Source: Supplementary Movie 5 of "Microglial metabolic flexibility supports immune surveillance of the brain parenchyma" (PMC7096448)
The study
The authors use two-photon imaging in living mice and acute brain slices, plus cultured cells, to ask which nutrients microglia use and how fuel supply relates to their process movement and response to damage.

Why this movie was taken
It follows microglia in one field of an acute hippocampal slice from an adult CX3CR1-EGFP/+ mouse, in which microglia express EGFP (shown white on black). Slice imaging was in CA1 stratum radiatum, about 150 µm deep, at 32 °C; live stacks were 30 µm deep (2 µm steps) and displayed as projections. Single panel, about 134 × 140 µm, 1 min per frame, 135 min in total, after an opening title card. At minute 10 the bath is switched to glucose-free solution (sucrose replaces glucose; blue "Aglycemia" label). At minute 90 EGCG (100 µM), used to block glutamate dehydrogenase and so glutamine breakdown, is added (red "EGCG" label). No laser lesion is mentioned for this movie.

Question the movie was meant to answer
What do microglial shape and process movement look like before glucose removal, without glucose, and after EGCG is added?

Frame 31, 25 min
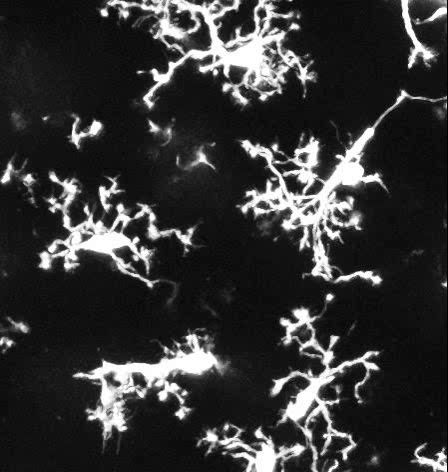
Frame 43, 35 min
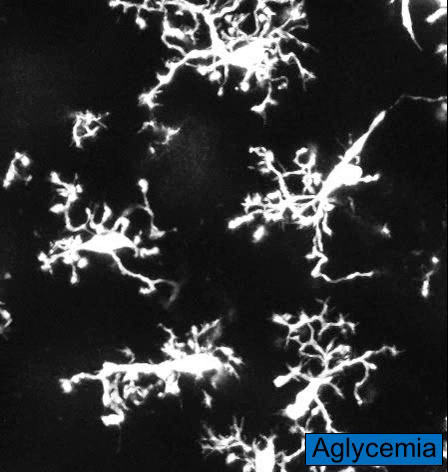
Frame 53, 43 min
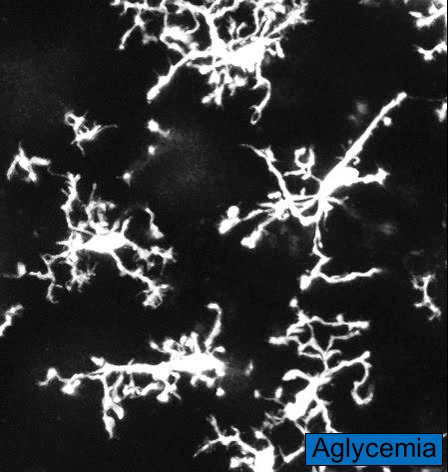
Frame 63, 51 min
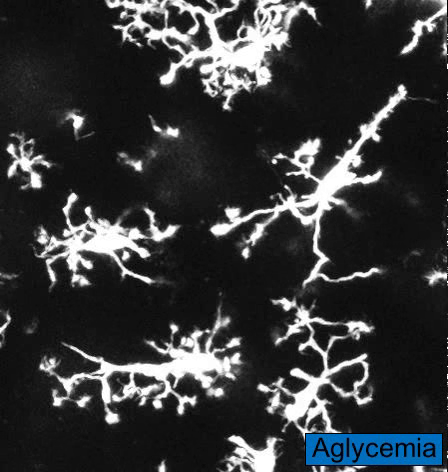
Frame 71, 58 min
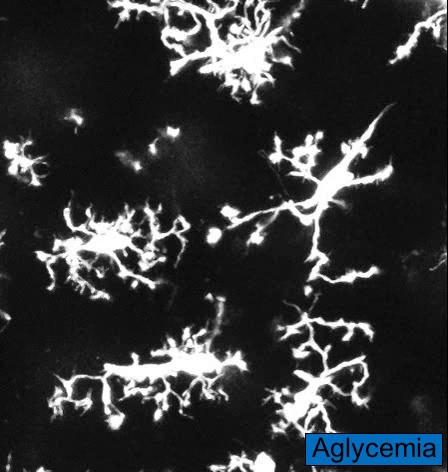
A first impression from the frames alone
A faint hooked extension holds its place for about 50 min, then a full branch appears along the same path. From 25 to 38 min, and again from about 54 to 73 min, the lower-right branch ends in a dim hook of nearly constant shape while the rest of the arbor is rebuilt. Between 77 and 84 min the branch becomes bright, forks and descends along roughly the hook's course, and by 92 min it fills the gap. The notes treat this growth as new exploration. With the draining and refilling thread on the cell with the long process, it is a second case in which an old path seems to foretell later growth. Inference: some distal paths are long-lived anchored tracks, so surveillance may partly reuse stored routes. The main alternative is a fixed out-of-slab segment that later comes into focus.

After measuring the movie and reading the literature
Microglial branch regrows near a faint standing trace
In one mouse brain slice, a faint hook at the tip of one microglial branch stayed put for about an hour before a bright new branch grew over its outer part, and one branch of a neighbouring cell drained to a thin thread and later refilled in place.

Microglia keep extending and withdrawing branches. Does a dim hook at the end of one branch mark a kept route that the cell reuses? The deciding tests, original z-stacks and a membrane or cytoskeleton label, cannot be run here, so depth, continuity and guidance stay untested.

What is seen, in 1 hook on 1 cell: the hook is present from movie minute 0 (the title card shifts the reader's times) and keeps its place and curve for about an hour while the nearby arbor is rebuilt. It is very weak at about min 22-40. There is no sideways drift in this period.

A bright branch then arrives. It first comes from another base by a straighter diagonal and overshoots the bend, with the hook still visible below. Only afterwards does a limb descend along the hook's outer part, its front passing from 5 to 14 um between min 57 and 70. It overlies the hook to 0.3-0.45 um, always offset to one side, and 0 of 400 matched placements did as well. The case was chosen afterwards, and the hook is not significant by itself in the whole-movie test.

The hook is 1.5-1.7 um wide but dim, whereas sharp threads are mostly 1.05-1.2 um. I therefore favour a peripheral segment of the cell at the edge of the imaged depth, with later growth near the same course. The nearly independent brightness of bend and tip (r=0.20) counts against a single rigid out-of-focus segment.

The wider idea rests on 1 clear process. On the neighbouring cell a bright branch drained within about 3 min to a thin beaded thread, kept its course for about 40 min and refilled. A second thread shrank back before regrowth. Among 15 faint objects in Movie 5, later brightness averaged 0.18 against 0.06 (P=0.02), but only 8 of 15 beat their null and 3 of 15 filled over half. Movie 2 gave 1 of 4, a brief precursor (P=0.49).

The source paper measures newly added pixels and overall shape; neither the passages read nor Figs 3 and 7 describe retained threads. The nearest opened paper, a live-imaging review, covers extension, retraction and filopodia. Nine searches of open papers found no drain-and-refill report, which is weak evidence of absence. One slice, mostly without glucose, need not represent normal surveillance.

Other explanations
1. Thin tether of the cell that guided regrowth (about 25%). For: 1 other process in this movie drained and refilled along its thread; front-like fill; outer overlap above matched placements. Against: hook wider than sharp threads; first growth came from another base and overshot.
2. Shared external track such as a vessel or fibre (about 12%). For: it would keep a fixed course. Untested: nothing else is labelled.
3. Chance overlap in projection (about 6%). For: one case picked afterwards, during general arbor growth; hook not significant in the whole-movie test. Against: 0 of 400 placements as good.
4. Compression memory or lateral drift (under 2%). Against: contrast varies over minutes; no lateral drift.

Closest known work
Nearest opened: PMC7982483 (live-imaging review, search terms only): microglial processes constantly extend and retract, and, citing Bernier et al., thin filopodia and large processes are regulated oppositely by cAMP. Same: thin and thick protrusions, continual turnover. Left as new: 1 process that drained, kept its course about 40 min and refilled, and 1 hook later overlaid by a branch. PMC7096448 (source, opened): same movie, overall motility only. PMC5783715 (THIK-1, opened by search terms): extension and retraction in all directions in slices, with z-drift registration; no path reuse found. PMC10993621 (opened by search terms): no match for revisiting, return or stability. Not opened, abstracts only: PMC12002979 and PMC10604474 (tunneling nanotubes); PMC4167701 (filopodia shaft adhesions). The primary filopodia paper was not returned.

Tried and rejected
Bulk refocusing as the whole explanation (front and new base). Lateral drift. Simple chance; the first version favoured the real offset by up to 1 px, so it was repeated with an offset search for every placement. The branch following the whole hook: rejected for the first proximal growth. Movie 2 as replication: not supported. Stored routes as a general rule: not supported, 7 of 15 faint objects did no better than their null. The 'max10' column in a check is mislabelled (it holds the lowest ten values) and is not used.

